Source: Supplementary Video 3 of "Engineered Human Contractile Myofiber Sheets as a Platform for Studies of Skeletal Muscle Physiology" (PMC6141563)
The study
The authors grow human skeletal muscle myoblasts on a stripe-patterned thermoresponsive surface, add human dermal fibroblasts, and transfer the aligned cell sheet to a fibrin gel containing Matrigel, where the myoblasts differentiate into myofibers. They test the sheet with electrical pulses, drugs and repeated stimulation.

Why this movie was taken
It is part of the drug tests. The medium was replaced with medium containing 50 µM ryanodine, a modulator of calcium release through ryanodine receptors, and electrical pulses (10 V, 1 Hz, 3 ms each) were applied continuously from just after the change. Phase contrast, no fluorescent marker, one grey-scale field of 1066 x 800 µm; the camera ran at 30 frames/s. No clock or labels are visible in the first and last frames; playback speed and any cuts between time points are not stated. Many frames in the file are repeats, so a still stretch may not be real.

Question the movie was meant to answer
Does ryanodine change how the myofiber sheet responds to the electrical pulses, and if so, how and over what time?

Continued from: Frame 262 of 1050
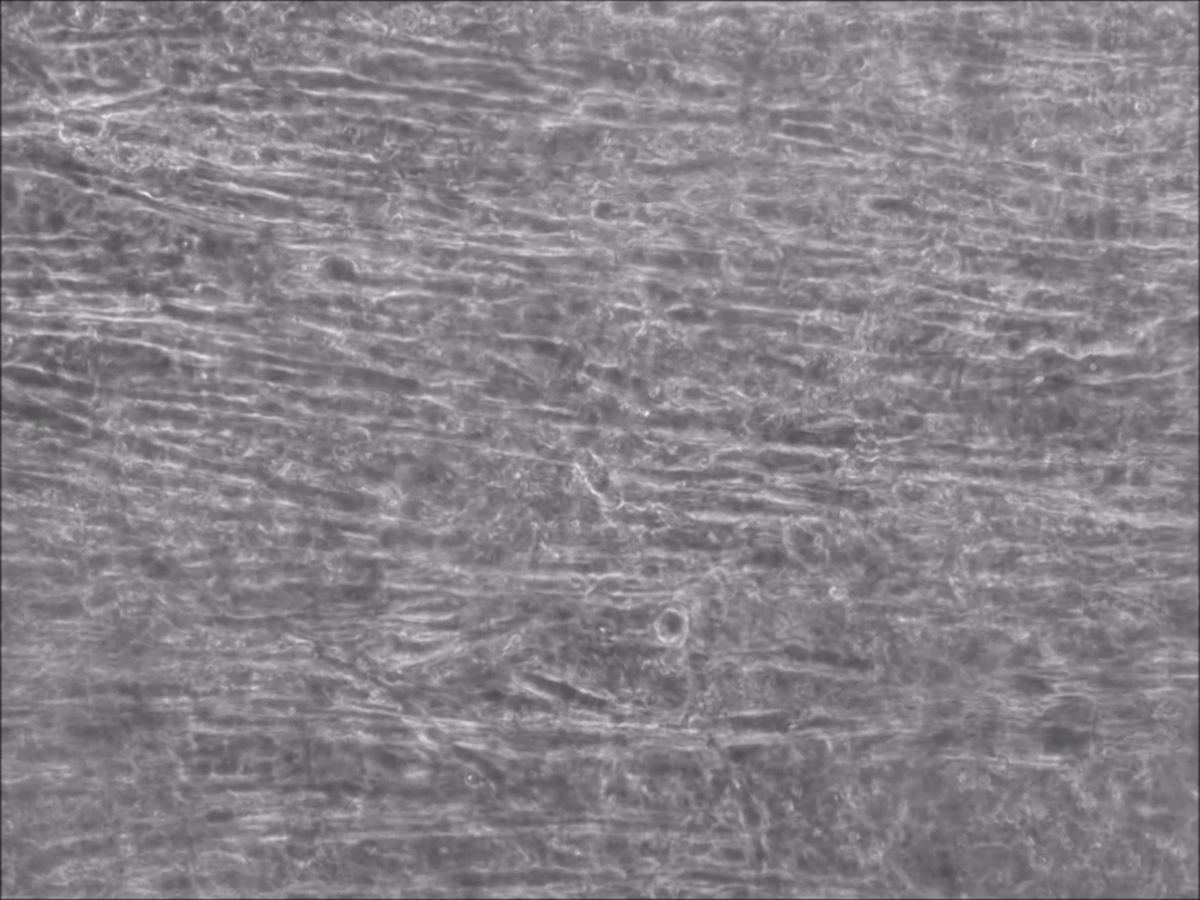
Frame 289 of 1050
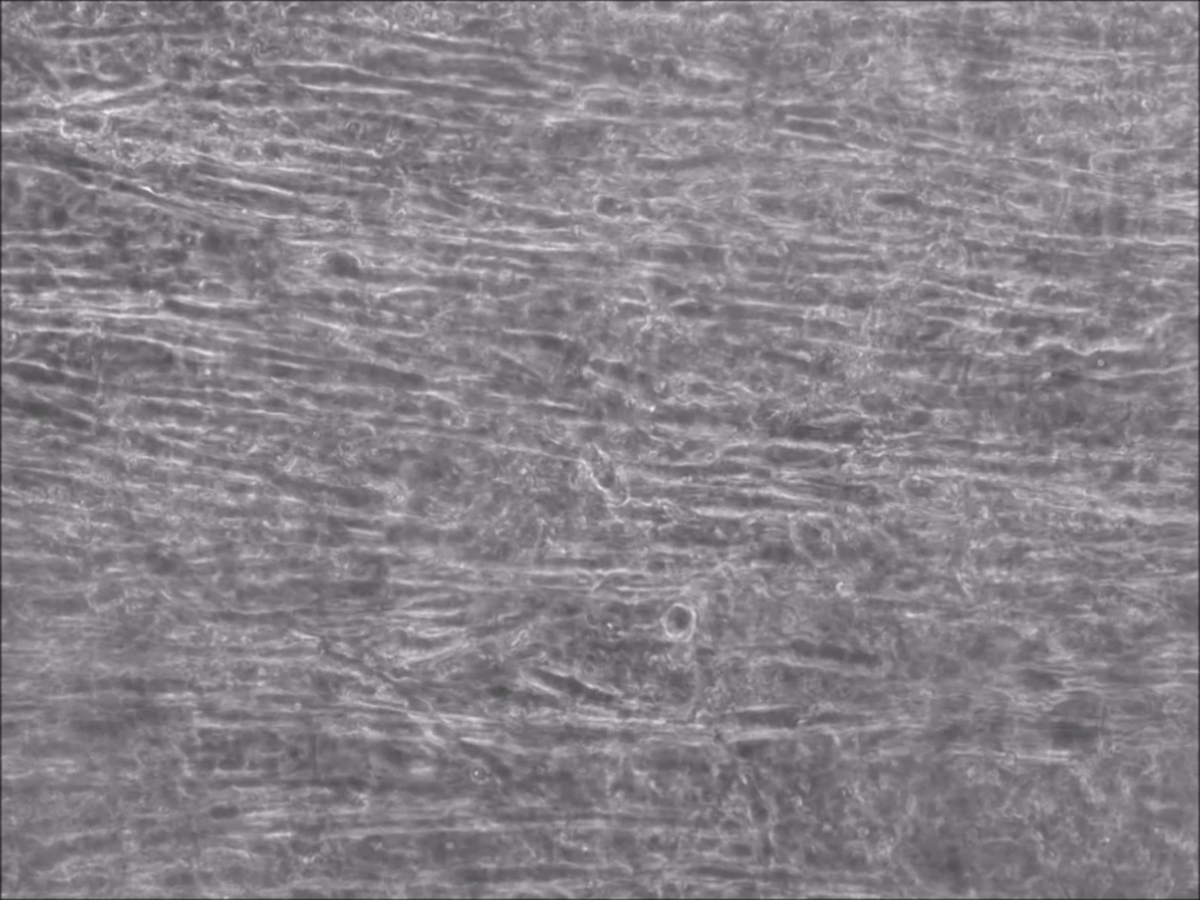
The myofibers relax slowly again, so the sluggish recoil belongs to successive beats rather than one odd twitch. The rounded body goes 1 to 2 µm farther in the first few frames, reaching its peak, and starts back at once without a long hold. It returns about 12 µm obliquely, half of it by roughly 12 frames into the interval, and is nearly still only in the last few. At 30 frames/s, that decay takes up most of the gap before the next pulse.

The slow decay suggests that calcium, or attached crossbridges, outlast the pulse, as expected if ryanodine-modified RyR1 keeps leaking while SERCA pumps. About a minute at 1 Hz is usually a light load for muscle cells; mouse C2C12 myotubes paced at 1 Hz kept a steady contractile activity for 3 h [PMC3534077], which makes fatigue less likely here, though human fibers in this sheet may tire sooner. The return ends within about 1 µm of the previous rest, so incomplete relaxation on this beat is too small to claim.

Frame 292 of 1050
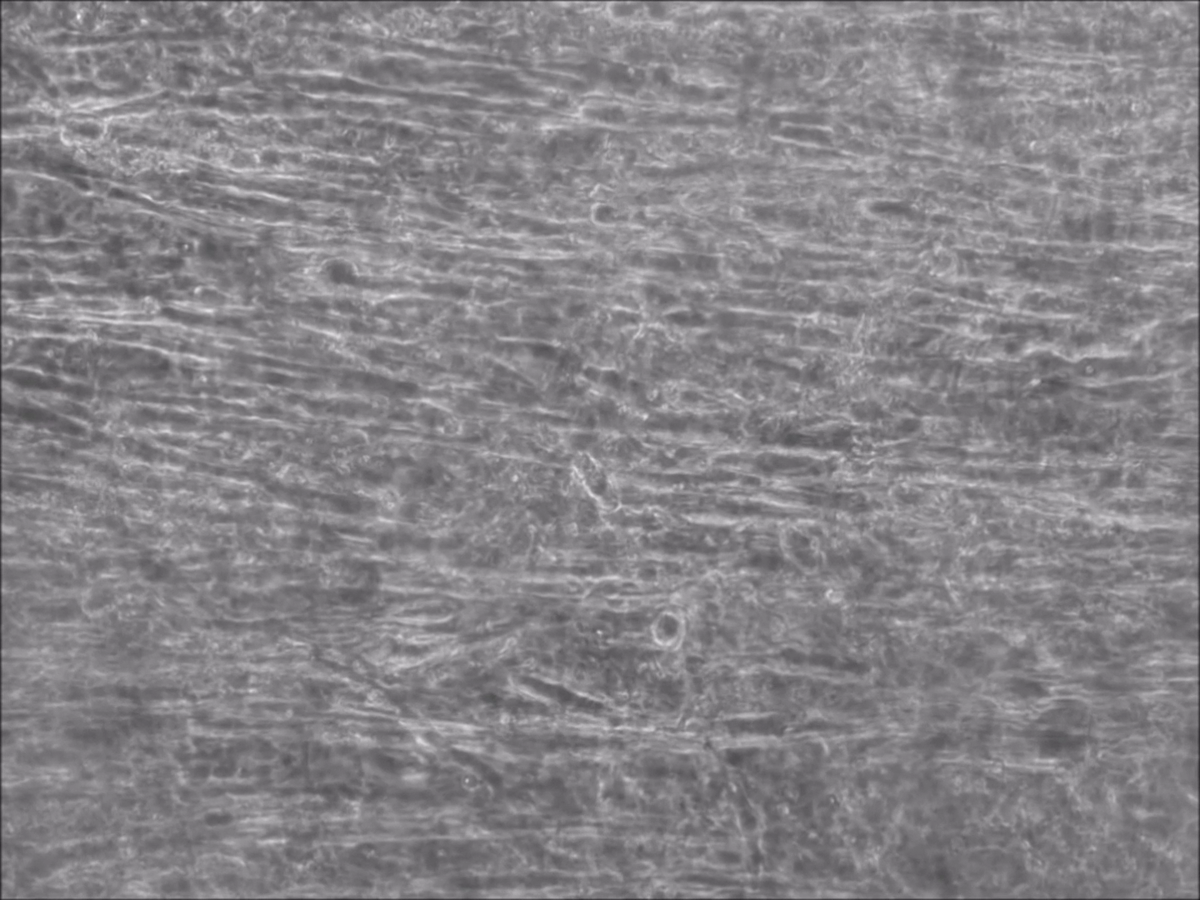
The myofibers twitch again about 30 frames after the previous onset, so depolarisation still triggers RyR1 release on each 1 Hz beat, at least for the three pulses seen since the cut. The rounded body is pulled about 12 µm, roughly 8 µm of it by the second frame and the rest in the last. This fast rise again contrasts with the slow decay just before it, so calcium clearance or crossbridge detachment still looks more affected than activation. The pulls after the cut all peak at about 12 to 13 µm, so neither store depletion nor fatigue is visibly advancing from beat to beat.

The whole field shifts sideways by roughly 6 to 8 µm, while lengthwise travel is about 10 µm around and beyond the rounded body but only 2 to 3 µm in the upper part and at the opposite end. The shared component is probably bulk movement of sheet and gel; the lengthwise difference better indicates local shortening.

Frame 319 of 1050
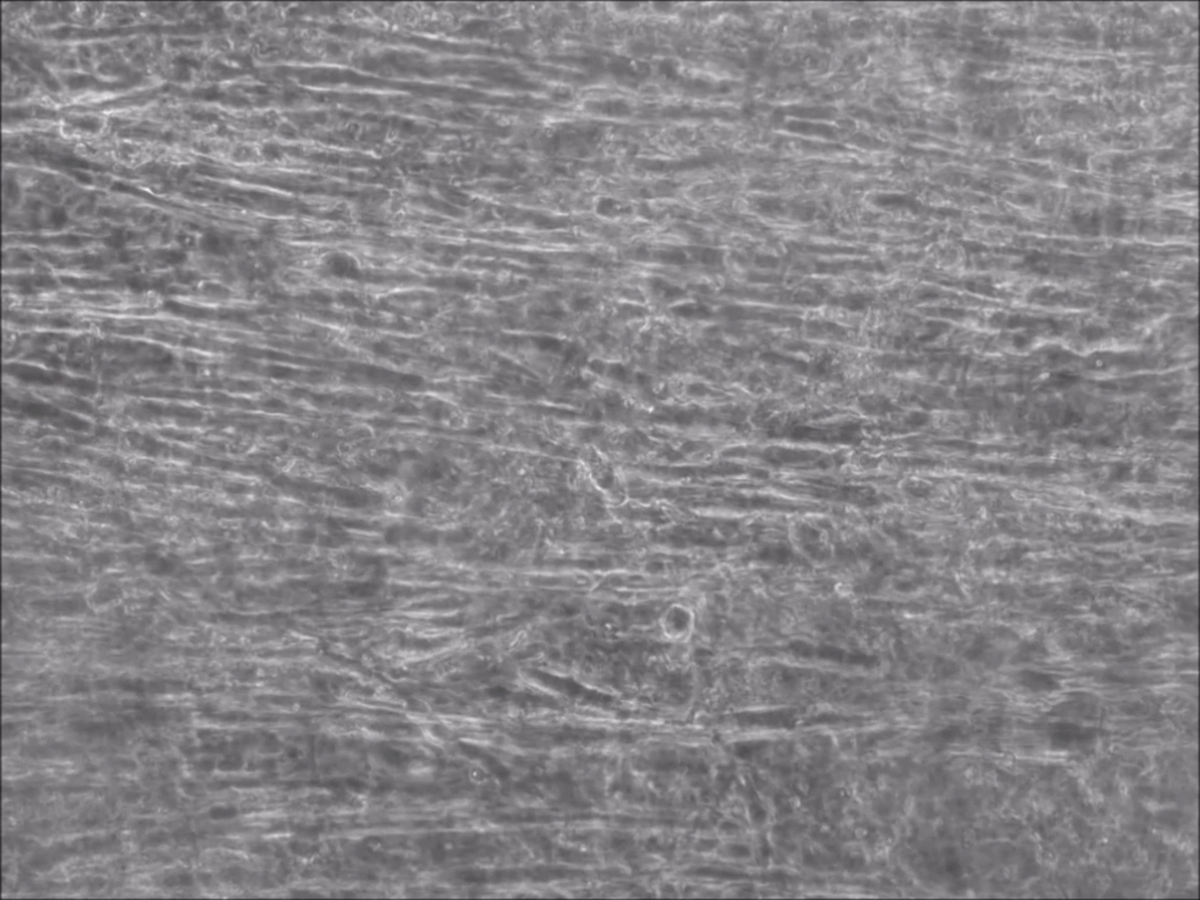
The myofibers relax slowly for a third beat in a row, so whatever slowed them during the cut now looks like a steady state rather than a change still growing from beat to beat. The rounded body drifts back about 12 µm along its oblique path, half of it within about 11 frames and 90% by about 22. In the last frames it has begun to move the other way by 1 to 2 µm, so the next paced twitch is starting almost as soon as this one ends. The return matches the pull closely, with no sign of incomplete relaxation larger than about half a micrometer.

The gel and passive cells recoiled faster before the cut, so passive stiffness alone is unlikely to set this pace. More likely, force lingers because calcium falls slowly: some RyR1 channels probably leak, yet SERCA still refills the stores and lets the sheet come nearly to its new rest. Slower crossbridge detachment from fatigue remains possible.

The return mirrors the pull, with structures around the rounded body recoiling about 8 µm or more lengthwise and the upper fibers about 3 µm, so regional tension is released where it arose.

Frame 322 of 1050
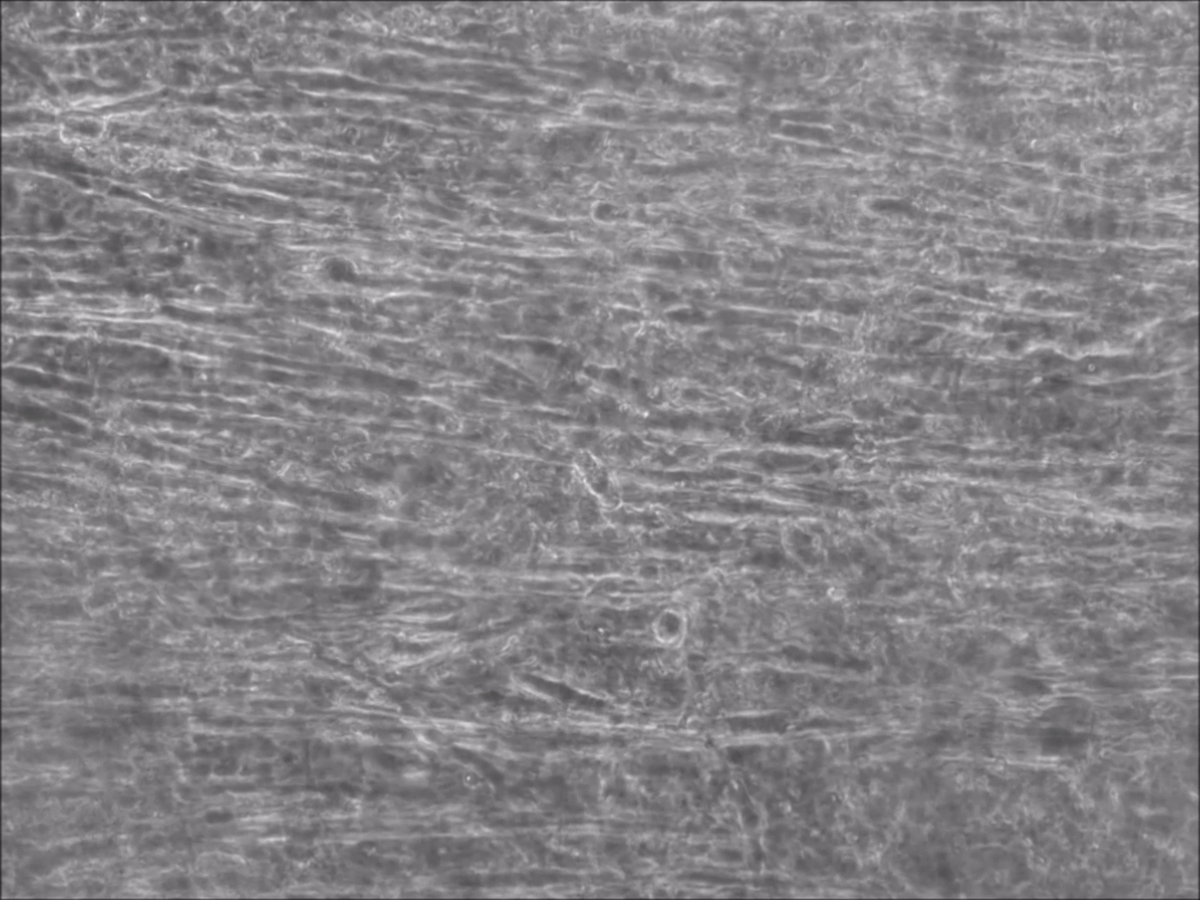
The myofibers are in a fourth twitch since the cut, about 30 frames after the previous onset, so membrane depolarisation still triggers RyR1 release once per 1 Hz pulse. The pull had already begun in the previous frame; the rounded body now moves another 9 to 10 µm along the same oblique path, nearly all of it at once. Calcium release and crossbridge attachment therefore remain quick, leaving the slower relaxation and the smaller pull as the clearest changes from before the cut.

Counted from its rest, this pull is about 12 µm, equal to the three before it. The stores therefore probably refill to the same level between beats despite any RyR1 leak, and neither depletion nor fatigue is advancing within these few seconds.

The strain pattern also repeats: structures around and beyond the rounded body travel farthest lengthwise, upper fibers about 2 to 3 µm, and the opposite end hardly moves. The same regions probably keep supplying or transmitting the force, with no sign of a fiber group dropping out.

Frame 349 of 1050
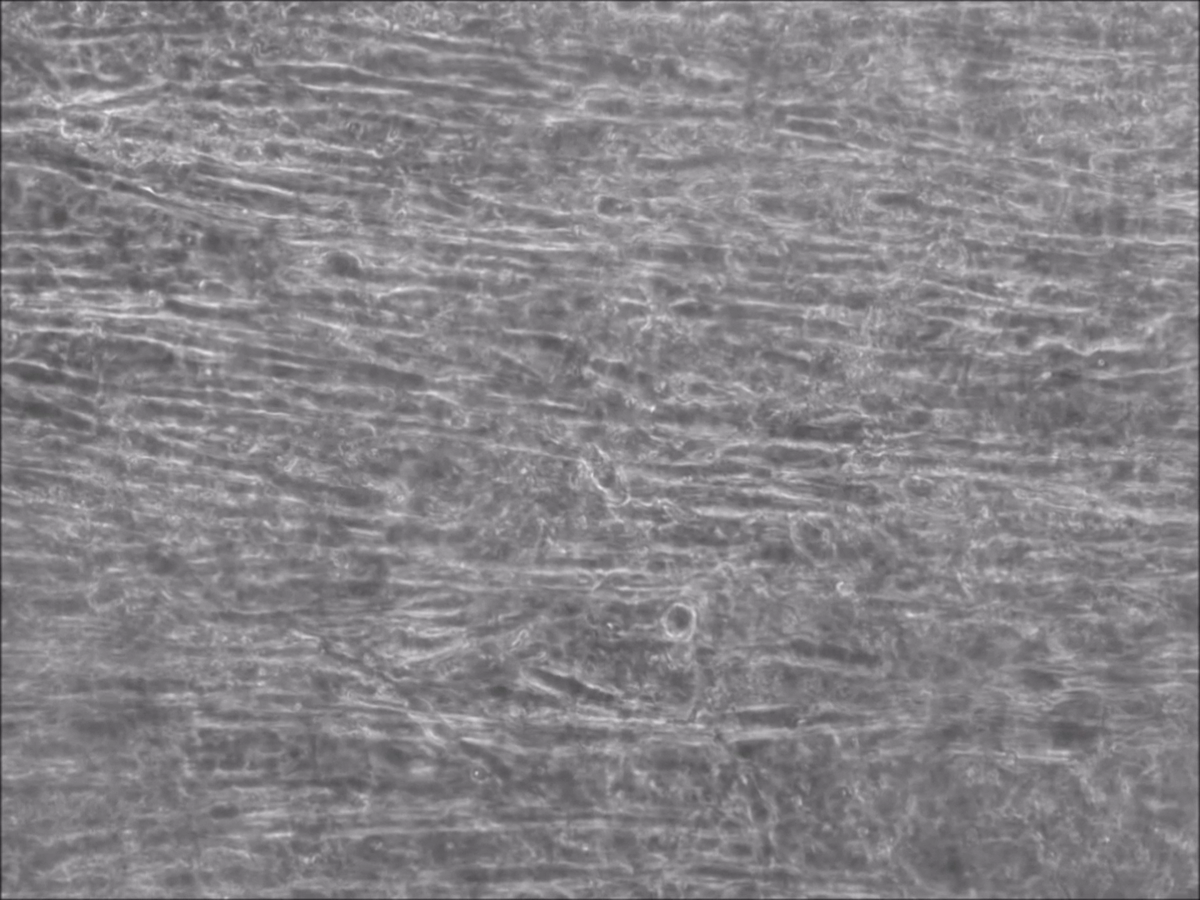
The myofibers let go slowly, a fourth sluggish relaxation at the same pace, so the post-cut calcium handling still looks stable. The rounded body stays near its peak for only about three to four frames, returns halfway by about 11 frames, and creeps through the last few micrometers almost until the next pulse is due. At 30 frames/s relaxation is half done about 0.35 s after the peak and 90% done by about 0.7 s, so activation or attached crossbridges outlast the 3 ms pulse longer than they did before the cut, as leaky RyR1 channels competing with SERCA would allow; slow crossbridge detachment could do the same.

The return of about 12 µm equals the pull, so no measurable contracture is added on this beat. The four beats seen so far reach practically the same size and decay along the same curve, so there is no alternation of strong and weak beats of the kind cardiac muscle shows when stores refill unevenly.

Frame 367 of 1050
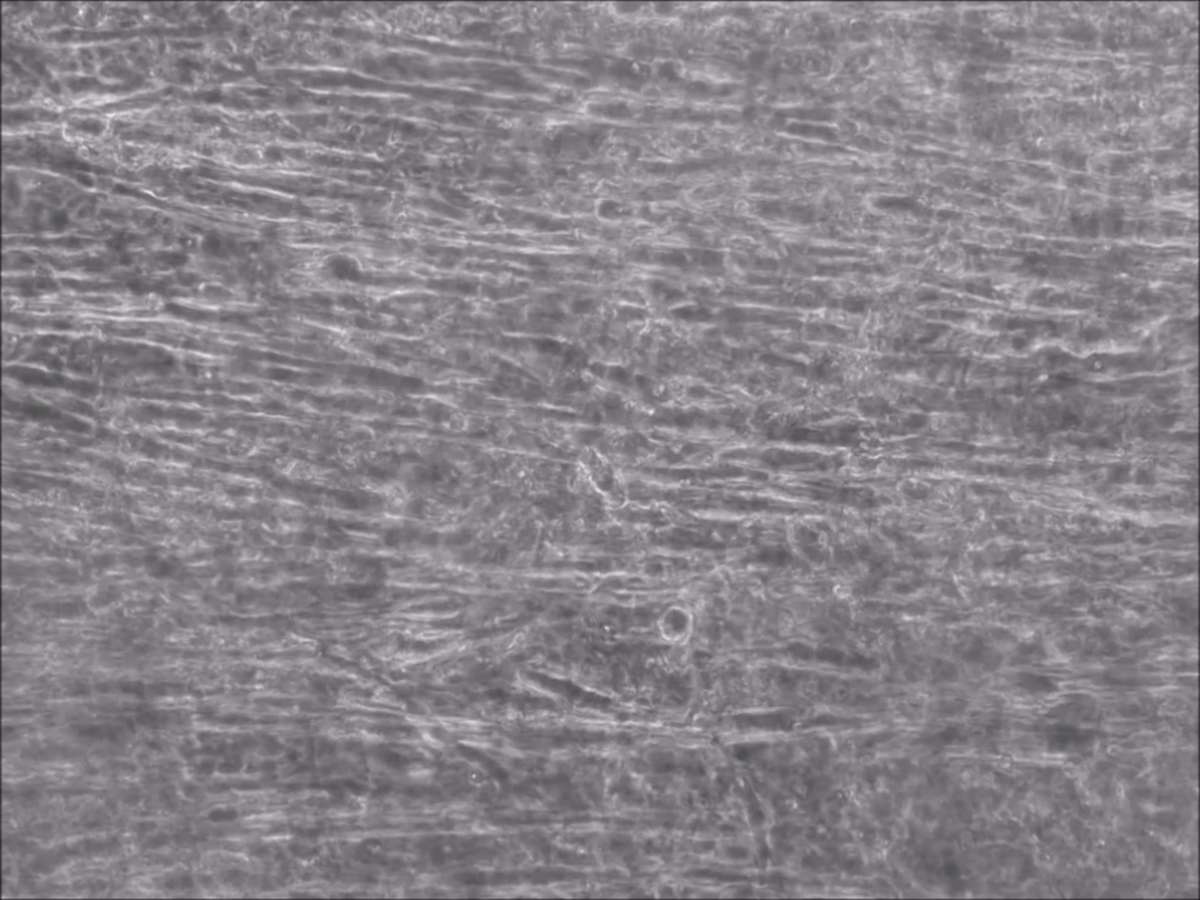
The myofibers answer a fifth pulse after the cut and are partway through relaxing, so RyR1 release still follows the 1 Hz pacing. The rounded body is pulled about 12 µm in the first frames of the interval and starts back within a few frames. It has recovered roughly two-thirds by the current frame, about 14 frames after the peak. The remaining 4 µm fits a relaxation still in progress rather than a new step of contracture, because earlier beats were equally far along at this point.

This pull is as strong as the others since the cut, all 12 to 13 µm, which argues against rapidly worsening fatigue or store depletion on a scale of seconds. The resting position from which the pulls start does creep slowly, about 0.3 µm per beat in the pulling direction. A little more shortening may therefore be left behind each second, as expected if calcium leaking through RyR1 slightly outpaces its clearance.

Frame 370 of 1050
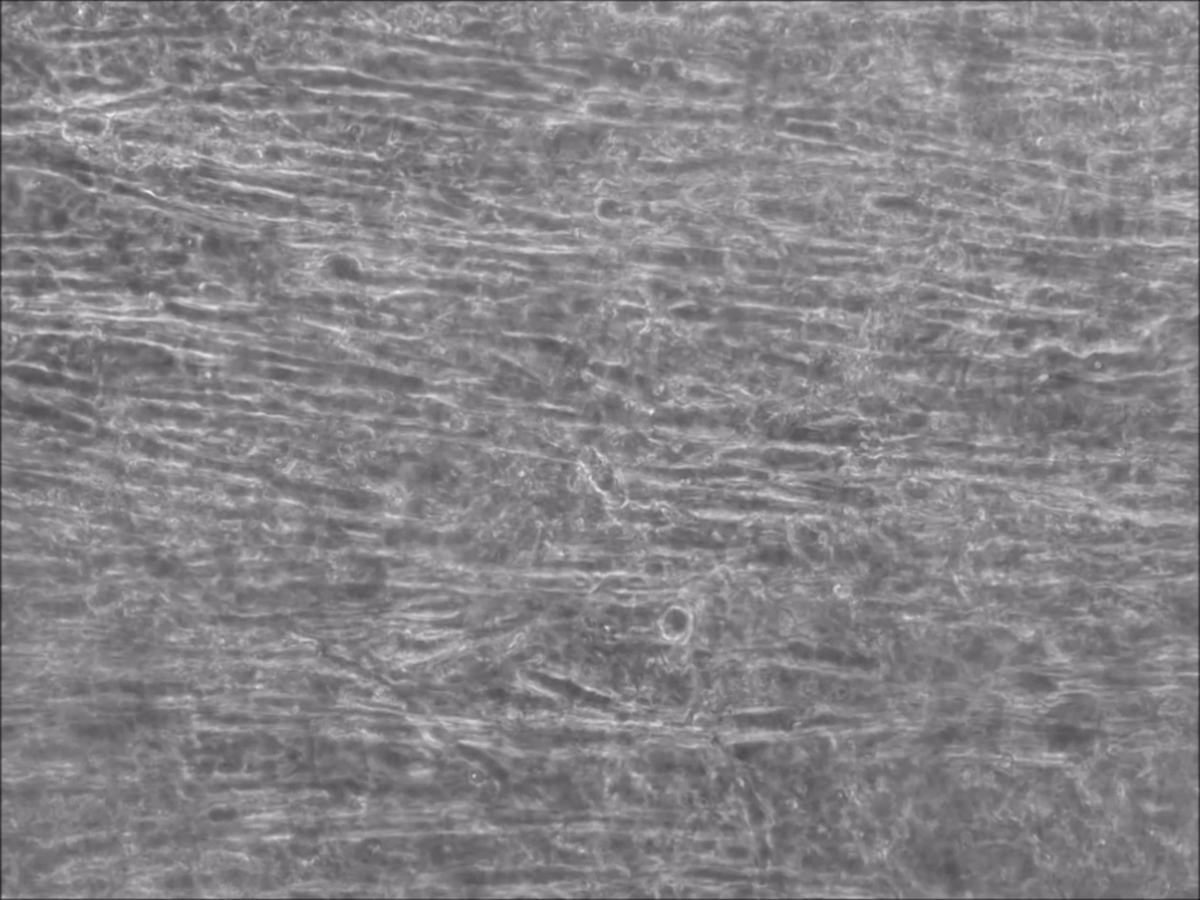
The myofibers barely move over these three frames, about 0.1 s at 30 frames/s. The rounded body shifts by no more than about 1 to 2 µm, and the neighboring fibers hold their positions within measurement error. No new pull appears, as expected about halfway between 1 Hz pulses, so nothing here suggests spontaneous calcium release strong enough to move the sheet.

The fibers probably still carry some residual force from the fifth beat, because the previous frame left about 4 µm to recover. A slow tail of relaxation would move the sheet only 1 to 2 µm in this time, and repeated frames could hide even that. The pause therefore neither shows contracture nor adds to the case for a RyR1 leak outlasting SERCA's clearance; whether the fibers finish relaxing before the next pulse is still open.

